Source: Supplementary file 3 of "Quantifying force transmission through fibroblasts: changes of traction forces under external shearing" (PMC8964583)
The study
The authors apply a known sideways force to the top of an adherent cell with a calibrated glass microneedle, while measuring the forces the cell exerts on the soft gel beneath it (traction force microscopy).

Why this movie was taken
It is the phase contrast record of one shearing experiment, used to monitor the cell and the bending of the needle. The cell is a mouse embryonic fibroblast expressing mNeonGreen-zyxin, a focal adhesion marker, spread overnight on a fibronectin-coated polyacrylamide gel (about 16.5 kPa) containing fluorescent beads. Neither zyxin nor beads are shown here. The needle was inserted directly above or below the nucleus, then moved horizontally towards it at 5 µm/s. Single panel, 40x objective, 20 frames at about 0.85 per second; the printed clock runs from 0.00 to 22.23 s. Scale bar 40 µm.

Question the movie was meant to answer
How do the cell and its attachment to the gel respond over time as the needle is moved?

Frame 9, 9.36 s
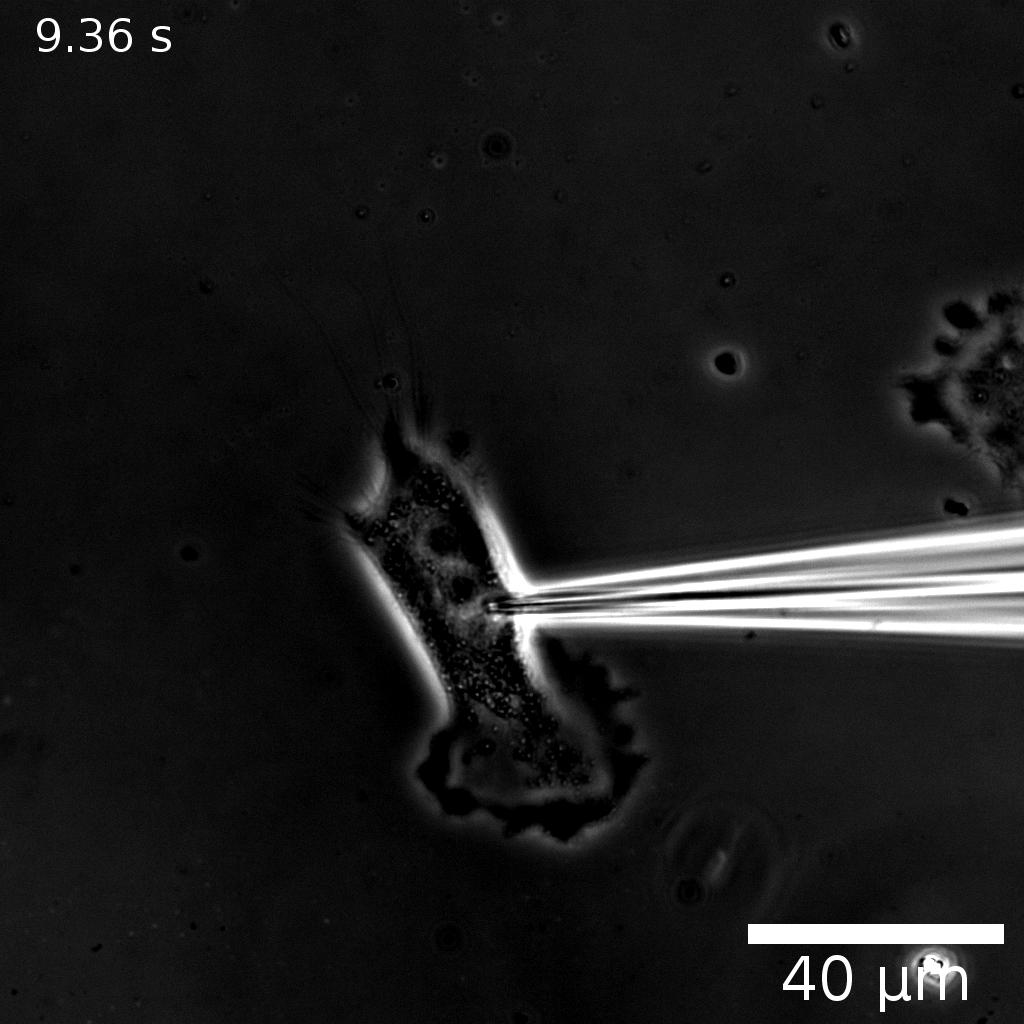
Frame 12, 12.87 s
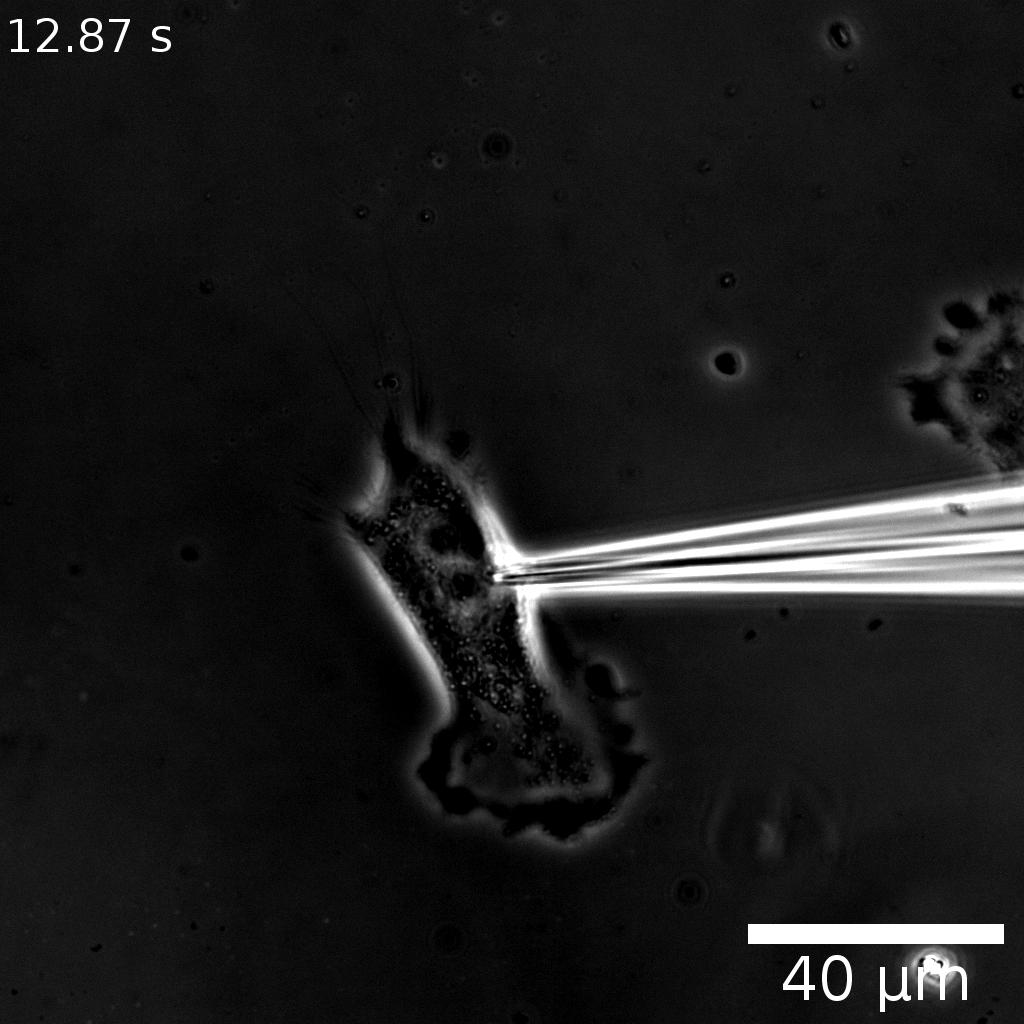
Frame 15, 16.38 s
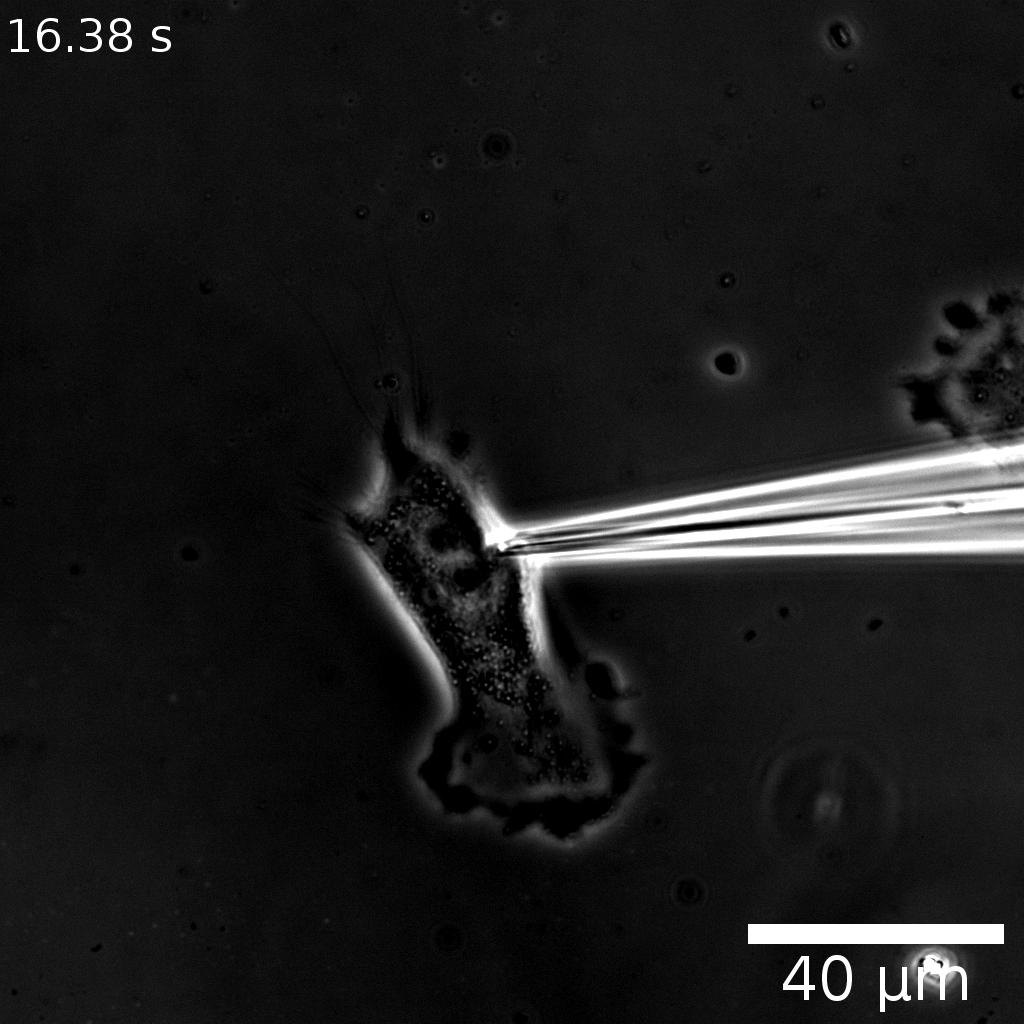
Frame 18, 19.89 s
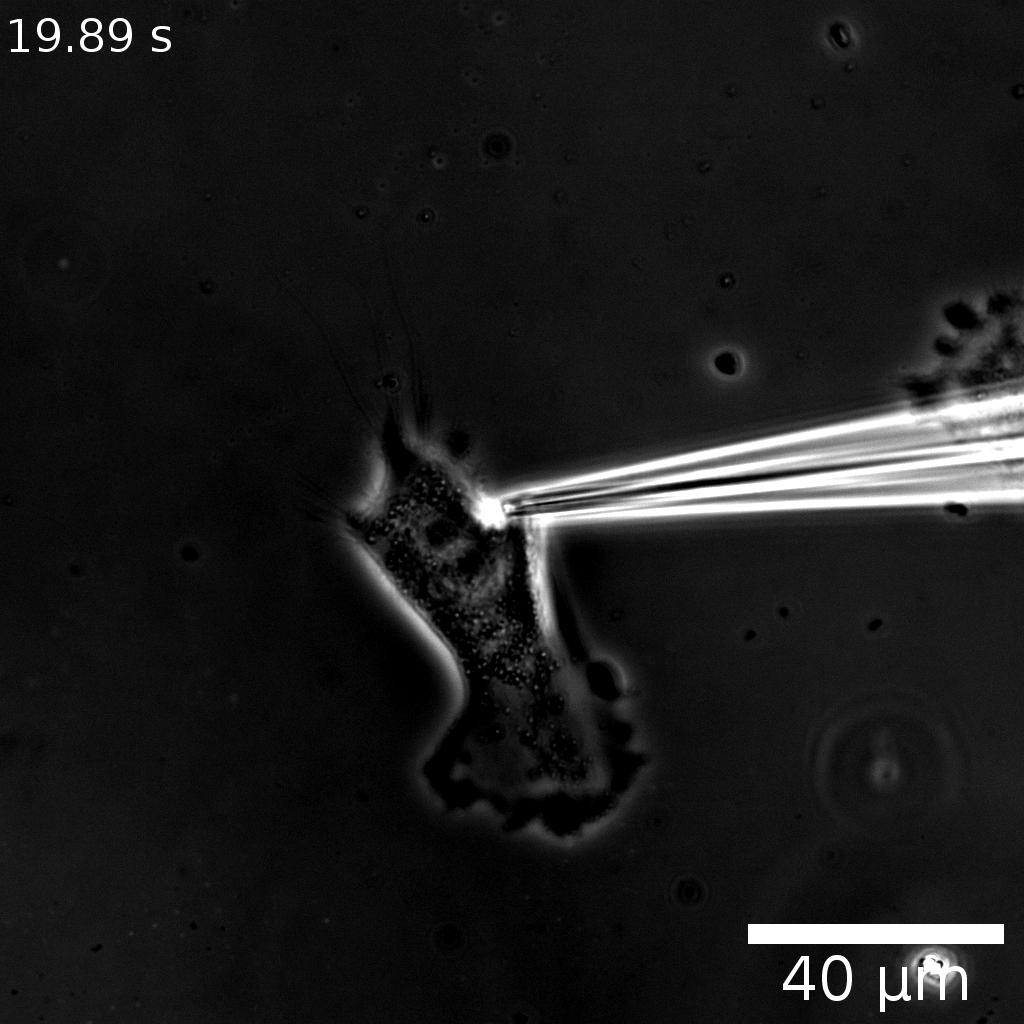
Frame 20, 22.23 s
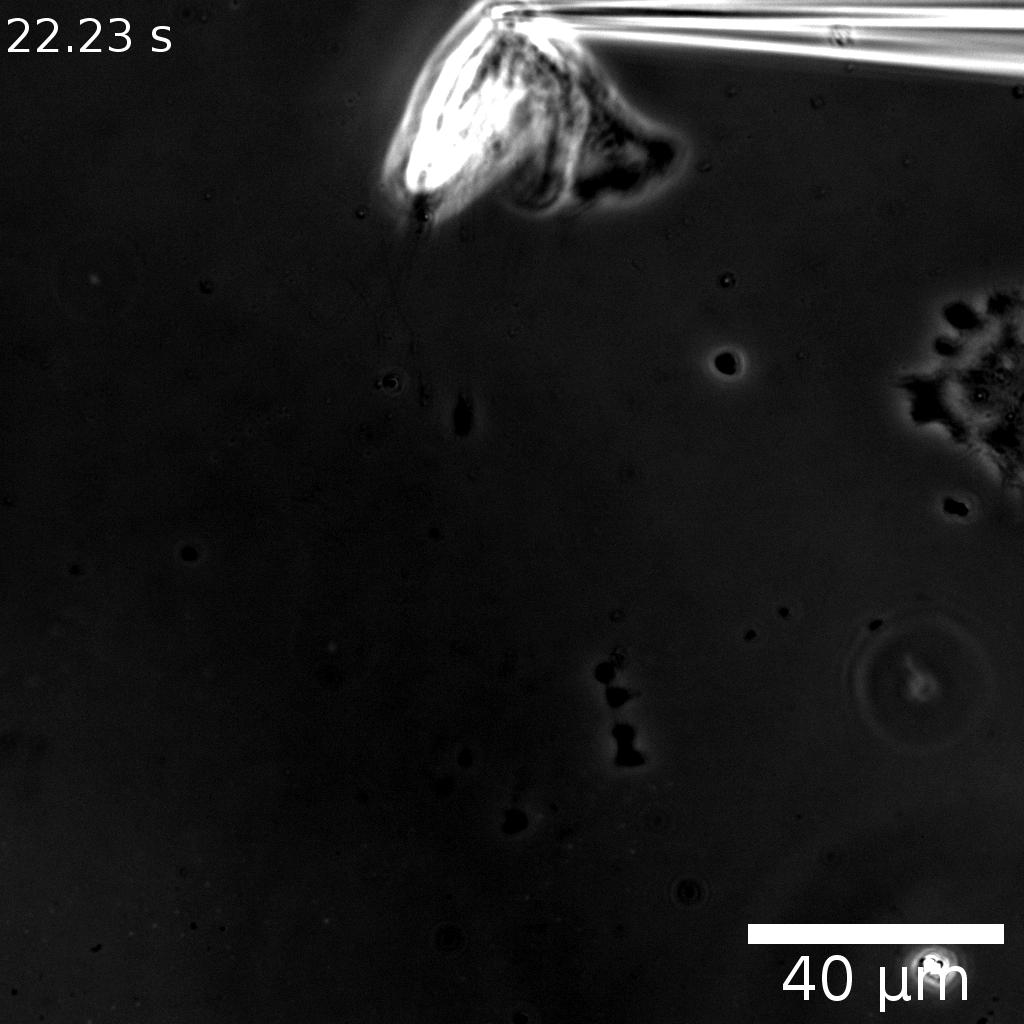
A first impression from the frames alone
Visible peeling starts on the side of the lamella opposite the needle. Seen: by 21.06 s the opposite flank bows in strongly and its lamellar corner retracts, with a scalloped rim between points that stay put, while the rear corners and needle-side spike hold. Inference: the strained neck transmits tension obliquely, so the far lamellar corner may be peeled inward while nearer sites are sheared. Alternatively adhesions are simply weaker there. Either way, proximity to the needle does not predict first failure.

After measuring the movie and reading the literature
Far corner peels late, needle side tears first
In one of three needle-dragged fibroblasts, the front corner away from the needle shaft slides inward just before the cell comes off, but the thin sheet on the shaft side had already visibly parted about eight to ten seconds earlier, and the paper itself already notes that this corner's load fell before rupture.

The wording that peeling starts opposite the needle fails in the one cell where it was proposed, and the pattern is absent from the other two: 1 of 3 cells shows the corner retraction at all.

The retraction itself is real. The opposite corner creeps inward from about 16 s, has moved about 1 µm by 19.89 s and 3.8 µm by 21.06 s; the right tip moves under 0.3 µm and the rear tips hardly at all, with a still background. It is not alone: bottom points had moved up as far by frame 18, and the bottom rim also breaks away in the last step. Only the inward motion is special to this corner beforehand.

An earlier change is visible on the shaft side. Once the needle clears it, the thin sheet withdraws at 8-11 s and by about 12 s has parted into outer islands and an inner strand; the islands stay put and remain on the gel after the cell has gone. This is by eye, and whether it is tearing or withdrawal is untested. Nor does the finding show that proximity is irrelevant: the needle tip is about 43 µm from one corner and 46 µm from the other.

The paper already holds traction for this cell (Fig. 5). Patch 3, the opposite corner, reaches 69-71 nN at 14-17.6 s and falls to 48 nN at 18.7 s while patches 1 and 2 climb to 20 s. The text names patch 3 as unloading before rupture. Three things go against a clean reading: the drop is only about twice the patch's jitter; it partly recovers to 57 nN at 20 s; and the small rear tractions of patches 5 and 6 declined by about 10 nN by 8-10 s, before patch 3. The rear lies ahead of the pull, so I read that as slackening, not rupture (inference); the rear tips hold in the images.

Why this corner? It started with the least front traction and has sparse zyxin outlines, so a weaker site is preferred at about 50%. Oblique peeling, about 35%, is neither shown nor excluded: sideways traction, height and zyxin during the pull are all missing. Gel stretch of about 0.4 µm is too small for the collapse.

Peeling and sequential rupture are known. What remains undescribed in what I read is the order seen in phase contrast and the islands left behind, in one cell.

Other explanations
1) Oblique tension or peel geometry overloads the corner (first reader). For: it moves inward as well as up, and patch 3's load grew most relatively (about 8 to 70 nN). Untestable here: no x-traction or height for this cell. About 35%, and compatible with the preferred account.
2) Only unattached membrane moved. For: held points stay while rim between them retracts, and patch 3 reloaded at 20 s. Against: patch 3 fell before patches 1 and 2. About 10%.
3) Elastic gel stretch. Fig. 6b reaches about 0.4 µm, centred on the bottom, weak at this corner; the 64 px PIV window smooths this, so it is a lower bound. May explain creep below about 0.4 µm and the shared upward motion of the bottom; not 3.8 µm. Under 5%.
4) Drift, focus or halo. Background and right tip are still. Under 2%.
5) 'Proximity to the needle does not predict first failure.' Not supported: by eye from a check the tip at frame 18 is about 43 µm from the left corner and 46 µm from the right, so the corners are nearly equidistant; and the earliest visible change was on the shaft side.

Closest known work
Nearest: PMC8964583 (source, opened), same cell and site, reports patch 3 unloading before rupture. Left as new: only the phase-contrast order (shaft-side sheet parts by about 12 s, far corner collapses at 20-21 s) and the islands left on the gel. PMC5125162 (opened at passages): lateral AFM force on chondrocytes, cells peel off, bonds break in the normal before the tangential direction; different cell and probe, no traction per adhesion. PMC6857480 (opened at passages): review, peel-off from one edge versus lift-off; no needle data. PMC10103301 (opened at passages): vertical detachment with traction maps, deformation foci remain after release; not lateral. PMC10165398 (not opened): rounding after partial adhesion loss. Riveline 2001 and Paul 2008, cited by the source, were not found by search.

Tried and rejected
Threshold-based radial rim detection failed on the left half because of the halo; template tracking used there. Dark-area counts were contaminated by halo and not used. Quiver maps give false matches at the needle and flank halos. Background spot (215,496) does not correlate, nor does the right-spike template after frame 17. Fig. 5f values were read by eye. Rejected: that peeling starts opposite the needle, and that needle proximity does not matter. Withdrawn on recheck: my earlier flat statement that rear traction did not fall first; rear patches 5 and 6 each lost about 10 nN by 8-10 s.

